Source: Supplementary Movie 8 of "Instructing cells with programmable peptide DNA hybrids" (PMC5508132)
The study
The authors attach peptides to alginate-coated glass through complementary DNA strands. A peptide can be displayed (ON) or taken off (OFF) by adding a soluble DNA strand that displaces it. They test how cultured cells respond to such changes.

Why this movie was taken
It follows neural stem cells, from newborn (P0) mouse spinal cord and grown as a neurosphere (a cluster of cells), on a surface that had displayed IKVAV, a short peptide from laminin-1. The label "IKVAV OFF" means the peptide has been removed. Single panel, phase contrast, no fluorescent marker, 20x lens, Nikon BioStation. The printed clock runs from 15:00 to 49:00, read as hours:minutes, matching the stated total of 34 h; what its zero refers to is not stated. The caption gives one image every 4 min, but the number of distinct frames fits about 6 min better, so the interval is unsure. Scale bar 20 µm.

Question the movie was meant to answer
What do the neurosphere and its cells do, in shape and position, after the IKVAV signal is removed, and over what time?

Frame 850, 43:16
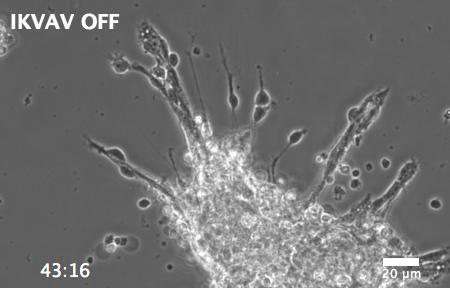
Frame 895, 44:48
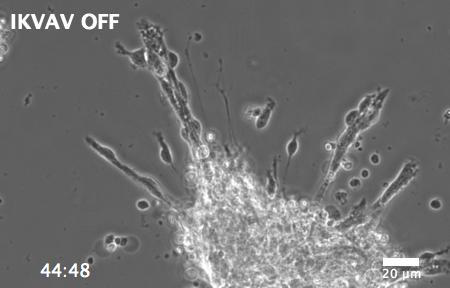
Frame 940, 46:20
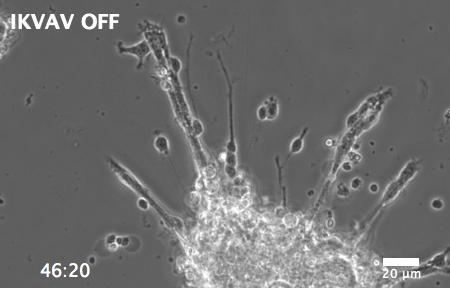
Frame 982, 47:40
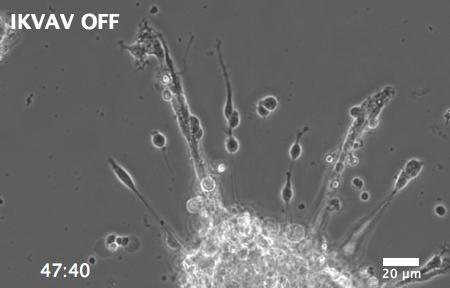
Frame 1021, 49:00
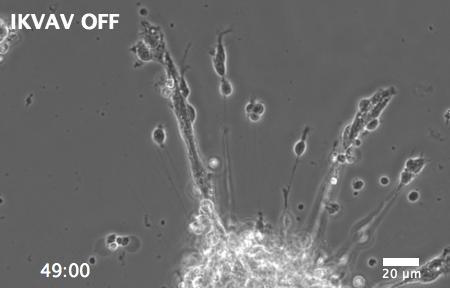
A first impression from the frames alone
A chain crawls away from the colony while the core contracts in the opposite direction. Three bodies exposed by the retreating rim separate from it by 46:44, travel outward and accelerate after about 48:20, and the leading tip branches by 49:00. Retraction would predict bodies being pulled in, as happens elsewhere. The process had regrown at 45:04-45:30, so the leading cell seems able to find footholds without displayed IKVAV. The head-to-tail order resembles chain migration of neural progenitors. Inference: a subpopulation with different adhesion or fate leaves as the core closes up.

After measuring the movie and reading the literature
Three cells climb outward as cluster shrinks
After the adhesive peptide was removed, the neural cluster pulled back, but one file of three cells moved outward along a long process that was already stretched over the surface, and the movie ends before showing whether they truly left.

First, what is missing: no force, inhibitor or marker test exists in this data, so neither the cause of the movement nor the identity of the cells is tested, and the movie ends before the chain's fate is known. The finding rests on one chain of three bodies.

Neural stem cells spread from a neurosphere are expected to draw back when IKVAV is removed. In Supplementary Movie 8 the core does so, yet in the last 2.5 h one file of three cells goes the other way. This is real. Between frames 945 and 1021 the lead body moved 85 px (about 47 µm by the printed bar) outward while the rim retreated 55 px; fixed dust moved at most 0.5 px along that axis. Mean speed was 18 µm/h for the lead and 17 for the tail.

Several details need correction. The lead did not speed up after 48:20; only the tail did. The process had not regrown: a thin strand stayed continuous through frames 885-925. Forks appear before 49:00. Earlier, a body on this same process was drawn into the cluster.

The geometry explains much. The tip advanced only about 20 px and the bodies closed on it, so the leading process shortened from about 94 to 29 px. This resembles body translocation along an extended process, a known mode of neuronal migration. Passive shortening is the main rival: it fits the shortening and the tail's late acceleration, but not the lead's undecaying speed, the advancing tip or the rear line that persisted to about frame 1013.

Movie 9, the second OFF movie, is the useful comparison. One cell climbed out at 1.30 px/frame, stalled, then snapped back at 4.04 px/frame and rejoined the cluster. A second cell only wavered in place. So a climb repeats once, but leaving does not: 0 of 5 other movies. My wider track set found no other outward mover in Movie 8 (1 of 30 tracks, the chain), but that tracker also missed the Movie 9 climb, so it is weak evidence of rarity.

A subpopulation with different adhesion or fate is unsupported. Footholds without IKVAV are not surprising: the paper reports more laminin after removal, and a few cells attach even on scrambled surfaces. The paper describes only regrouping. Supplementary Fig. 19b shows this field at 46:00, before the climb, and labels 16:00 as ON, contradicting the movie. Chain migration from neurospheres is known. What is left as new is a modest setting for familiar behaviour.

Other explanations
1. Passive elastic shortening towards the anchored tip, about 25% as the main cause. For: process shortens 94 to 29 px, tip nearly fixed, tail accelerates late as the rear line thins. Against: lead speed rises rather than decays over 2.5 h, the tip advances, rear line still visible until about frame 1013, and a real recoil (Movie 9) is about 3 times faster. A slow viscoelastic pull is not excluded.
2. Distinct leaver subpopulation or fate, about 5%. For: only this chain goes far. Against: 1 chain, no markers, both directions on one process, the Movie 9 climber returned.
3. Drift, flow or reframing, under 1%: dust still, loose round body nearby stays at y about 160-170.
4. Peptide still ON, about 3%. Supplementary Fig. 19b labels the 16:00 image of this field 'IKVAV ON' against the movie's OFF label, but labels 46:00 OFF, so the late window is OFF in both.
5. Weak adhesion without any peptide: on alginate, bare DNA and scrambled surfaces, cells adhere poorly but some small attached cells and clumps are present. This is compatible with footholds not needing IKVAV; not a separate cause.

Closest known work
Nearest opened: PMC11790904 (passages): olfactory interneurons alternate leading-process extension with body translocation, via membrane tension and rear actomyosin. Same: body moves up an extended process. Differs: no neurosphere, no ligand removal.
PMC4333314 (passages): mouse SVZ neurospheres; bipolar cells form chains extending from spheres under an electric field. Same: file of cells leaving a sphere. Differs: Matrigel, field applied, no contracting core.
PMC2951355 (passages): human progenitors on laminin; small TuJ1+ cells move up to 10 µm/h led by the longest process. Differs: human, laminin present.
PMC5508132 (source, passages): inward regrouping only.
PMC10724447 (not opened, abstract start only): reversible DNA-driven RGD adhesion.
Left as new: the outward climb while the core retracts after ligand removal, 1 chain plus 1 returning cell.

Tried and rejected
Drift and flow (dust still). Acceleration of the whole chain after 48:20 (only the tail). Regrowth of a lost process (it never disappeared). Late branching as a departure step (forks earlier). Automated tip detection failed on the thin process, so tip positions are by eye. The blob tracker under-detects; one re-track locked on rim texture and one lost the fast return; a velocity-predicting tracker then followed it. No systematic count in Movie 10 or Movie 6.

